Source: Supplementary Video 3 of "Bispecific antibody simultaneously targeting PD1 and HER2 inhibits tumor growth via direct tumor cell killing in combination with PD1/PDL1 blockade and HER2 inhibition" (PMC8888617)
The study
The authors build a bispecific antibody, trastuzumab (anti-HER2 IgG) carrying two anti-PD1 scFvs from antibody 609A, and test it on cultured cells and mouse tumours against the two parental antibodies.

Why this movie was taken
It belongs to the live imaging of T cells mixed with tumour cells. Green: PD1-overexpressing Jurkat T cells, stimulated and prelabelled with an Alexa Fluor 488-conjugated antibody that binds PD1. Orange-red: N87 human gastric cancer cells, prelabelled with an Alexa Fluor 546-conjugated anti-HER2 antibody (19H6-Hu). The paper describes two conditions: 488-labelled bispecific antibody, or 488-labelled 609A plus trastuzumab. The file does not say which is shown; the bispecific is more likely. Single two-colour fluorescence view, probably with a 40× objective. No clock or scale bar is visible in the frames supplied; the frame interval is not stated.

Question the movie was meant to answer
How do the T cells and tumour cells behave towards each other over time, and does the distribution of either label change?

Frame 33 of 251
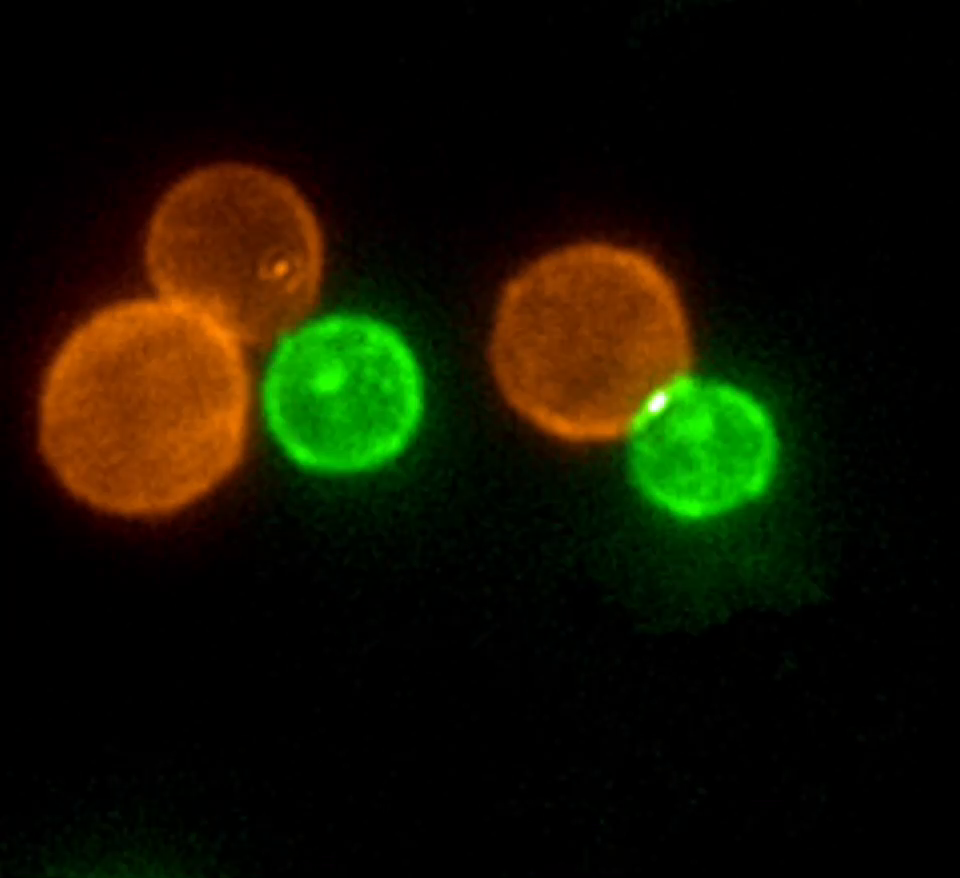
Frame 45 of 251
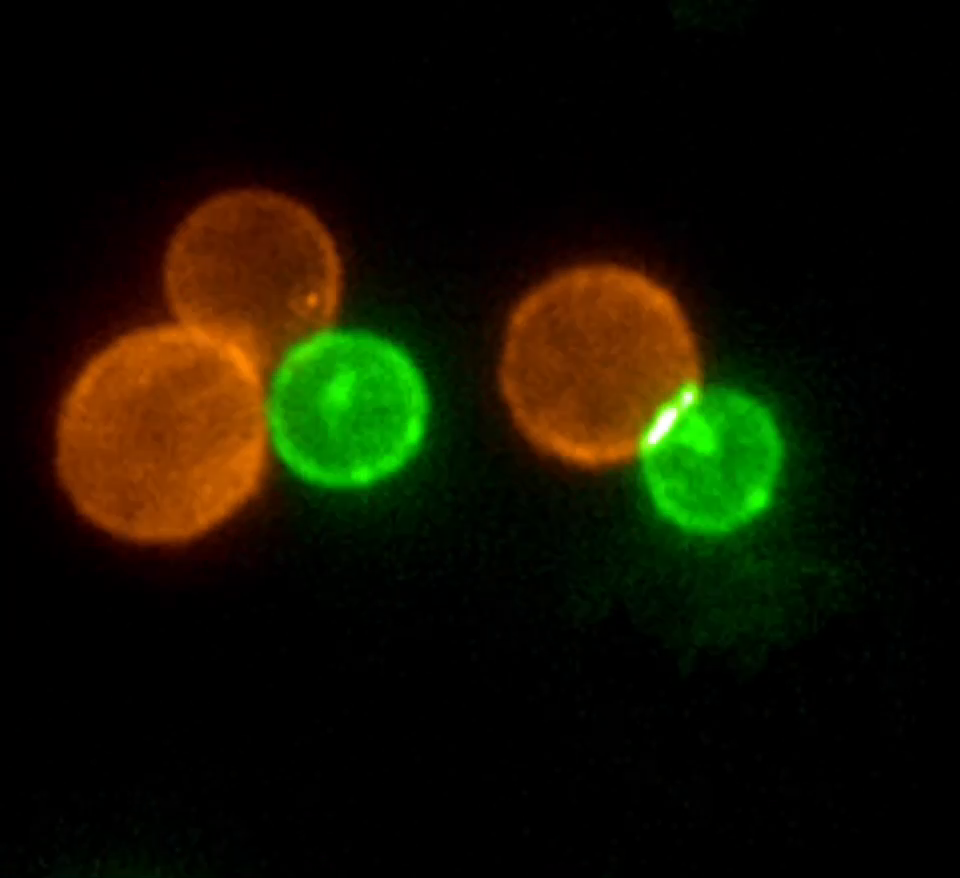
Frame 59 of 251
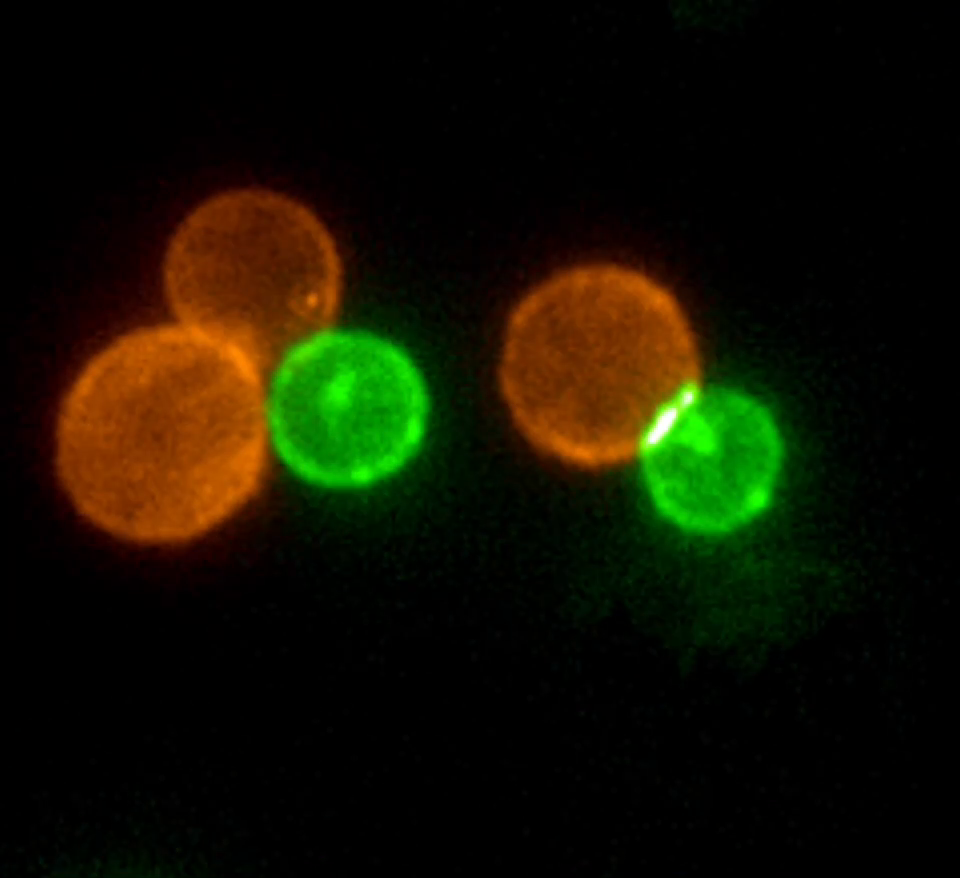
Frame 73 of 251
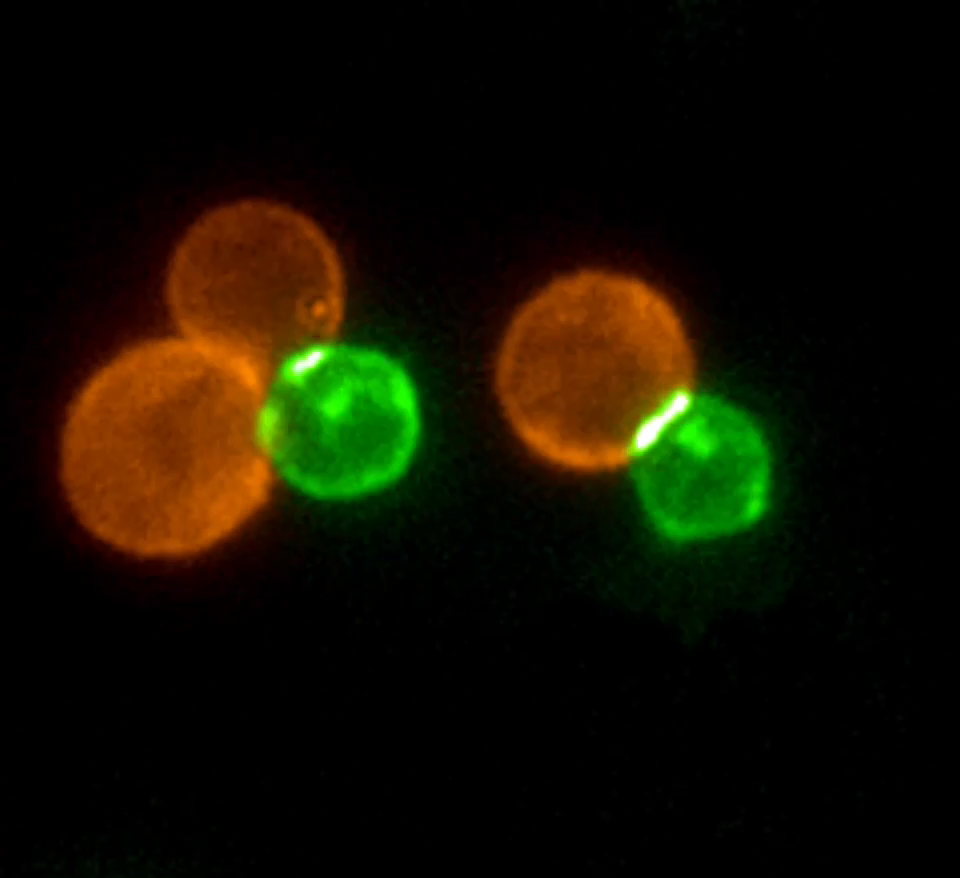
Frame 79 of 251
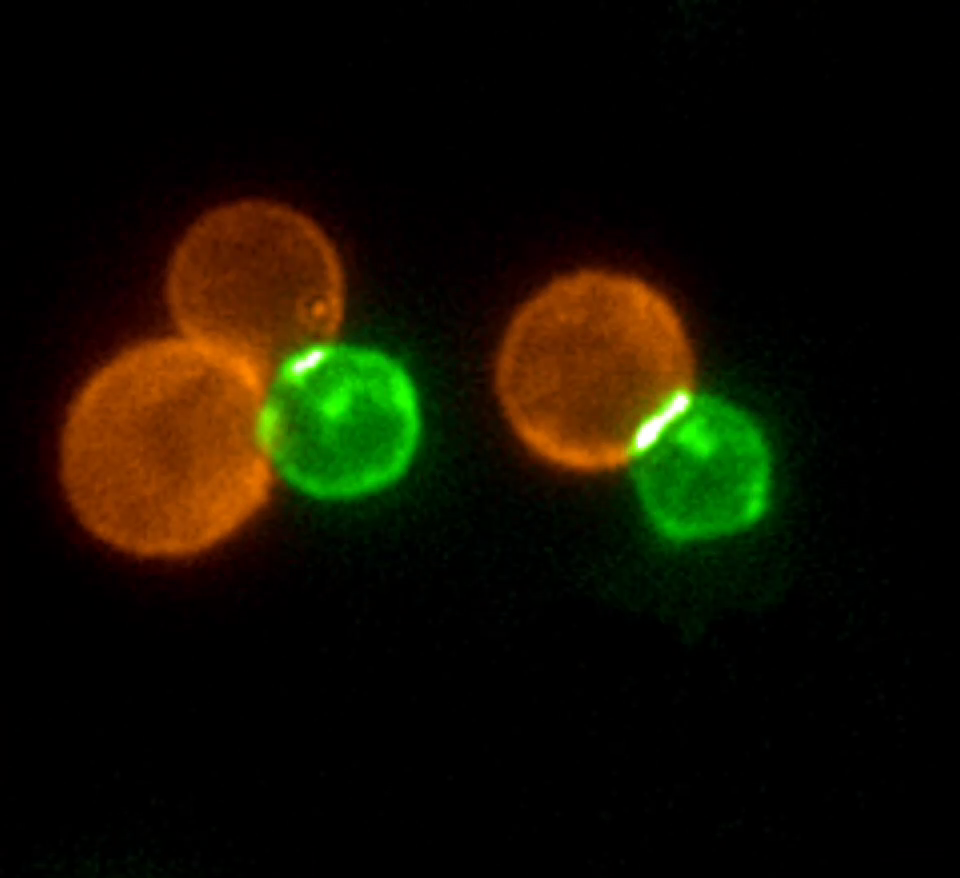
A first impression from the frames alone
The PD1-rich junction appears to sink inside the tumour cell's outline as it shrinks. Seen: the early PD1 band lies along the tumour rim. By eye, its centre moves from about nine tenths of the tumour radius (frames 33-45) to about four fifths (104-164) and about three quarters (208-244), while the band shortens into a block. A flattened contact should lie closer to the rim as it gets shorter, so simple flattening predicts the opposite. The notes record shortening and thickening but not this inward shift. Inference: the T cell may be pushing a protrusion into the tumour cell, PD1-antibody-HER2 membrane may be invaginating or entering the tumour cell (trogocytosis or trans-endocytosis), or the T cell may be sliding over or under its partner. Established knowledge: T cells can make invasive protrusions, and receptors can be pulled across cell contacts. Saturation blooming and tilt are serious alternatives.

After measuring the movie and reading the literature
Bright T-cell contact shifts inside tumour-cell outline
At one of seven contacts measured, the bright PD1 patch joining a T cell to a tumour cell drifted clearly inside the tumour cell's edge, but this flat movie cannot tell a real push inward from a contact that has tilted over or under the round cell.

No test available here can show depth, so the cause stays open; what follows separates the measured shift from its reading.

A T cell and a tumour cell joined by an antibody that binds PD1 on one and HER2 on the other form a bright PD1 patch where they touch. The first reader thought the patch sinks inside the tumour cell's outline as it shrinks.

The inward move is real in the image. Circles fitted to the free HER2 rim put the patch centre at 0.897 of the tumour radius when first clipped, 0.788 at frame 103 and 0.755 at the end. It is one-sided: the tumour-facing edge advances 28 px while the T-cell-facing edge stays near the rim. A simulated contact that only brightens moved its centre by at most 2 px. But about three quarters of the shift comes while the band is near its longest, so it is not chiefly tied to shrinking.

Milder drift is common: 5 of 7 junctions in three movies fall by at least 0.03 of the radius, and 2 of 7 barely change. One drifts while its band lengthens, which flattening can explain. Only the lone pair, 1 of 7, ends inside the HER2 rim peak.

The cause is untested. The tumour outline flattens beside the patch mid-movie and then mostly recovers. A thin disc on an undeformed sphere tilted about 30 degrees gives the late centre to within 4 px and most outer edges, missing one by 8 px; it fails mid-movie without added flattening. The lone T cell loses rim contrast while its neighbour largely keeps it, which fits local defocus or simply PD1 depletion. The 0.55-aperture objective given for the fixed-cell assay would superimpose a tilted contact on the tumour cell. I favour flattening followed by tilt (60%). The T cell's centre approaches less than rolling alone needs, so a blunt indentation remains possible (25%). Uptake of PD1 membrane is unlikely (7%): no separate green spot appears beyond the patch's halo in 15 of 15 images, although spots dimmer than about 30 grey levels, or within 40 px, would be missed.

The paper describes synapse formation, not this movement. Supplementary Fig. S4a shows the late block without remark and labels all three movies as the bispecific antibody, so there is no control movie. The nearest paper opened shows projections and flattening at killer-cell contacts by electron microscopy. What is left is one measured case with an ordinary explanation available; confocal z-stacks with membrane dyes would decide.

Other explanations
(a) True indentation by a blunt T-cell nose or the pressed-in T cell, membranes intact: about 25%. For: one-sided growth toward the tumour; the patch moves more than the T-cell centre; local flattening is real. Against: the patch lies roughly within the overlap of the two fitted circles (T-cell near edge 0.55-0.79 R), so no protrusion is required; the rim beside it recovers late; no HER2-lined pocket can be read under the clipped patch. Untested in depth.
(b) PD1-antibody-HER2 membrane entering the tumour cell: about 7%. For: the patch ends inside the rim peak. Against: one compact block joined to T-cell green, and no green spot beyond its halo: in 15 of 15 images all residual green touches the 40 px exclusion edge. Limits: injected spots were found only at amplitude 30 of 255 or more, not at 10-20, and anything within 40 px is hidden. A cruder spot count gave 3 late against 0-2 early in this cell and 2-3 in o2 upper; a check places the lone cell's as patch halo, the o2 ones were not followed up.
(c) Saturation alone: about 4%. Against: a check, and drift in o1, mostly unclipped.
(d) Simple flattening alone: about 3% here. It contributes up to ~103 and could suffice for o2 upper, whose band lengthens 13 to 79 px. A flat 44 px chord predicts 0.967 of the rim peak at 251, measured 0.863.
(e) Channel shift or drift: <1%; the second junction in the same frames moves only 0.03-0.04 R.

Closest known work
Nearest opened: PMC3936284 (passages): electron microscopy of killer T cell contacts, with early interdigitating projections then flattening. Same class: remodelling of a T cell-target interface. Differs: nanoscale, TCR-driven, other cells, no bulk inward shift of a receptor patch.
PMC8888617 (source, opened): same cells and synapse, end state pictured in S4a; shift not measured.
PMC10602533 (opened, passages): PD-1/HER2 antibody crosslinking T and gastric cancer cells; adhesion and a presumed synapse, no patch geometry.
PMC12146755 (opened by keyword): CD3xHER2 synapses; no match for protrusion, trogocytosis, invagination, deformation or indentation.
Abstracts only: PMC4329225 (HER2 trogocytosis from cancer to immune cells, opposite direction); PMC9477731 and PMC9975936 (CTLA-4 transendocytosis); PMC12265740 (T-cell protrusions in HER2-CAR signalling). The anti-EGFRxPD1 predecessor (source reference 39) was not found.
Left as new: only the measured inward shift of a PD1-antibody patch past the HER2 rim peak, at 1 of 7 junctions.

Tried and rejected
Blooming alone. Channel shift. Flat chord as sole cause. Whole-cell roll of 30 degrees as sole cause. A green threshold with a search cap at 1.12 R clipped the outer edge and was replaced. T2 rim contrast with a fixed centre was wrong in early frames and redone with tracking. The first spot detector failed its control (injected spots did not raise the count reliably) and was replaced. Some T2 circle fits failed at 72-103.

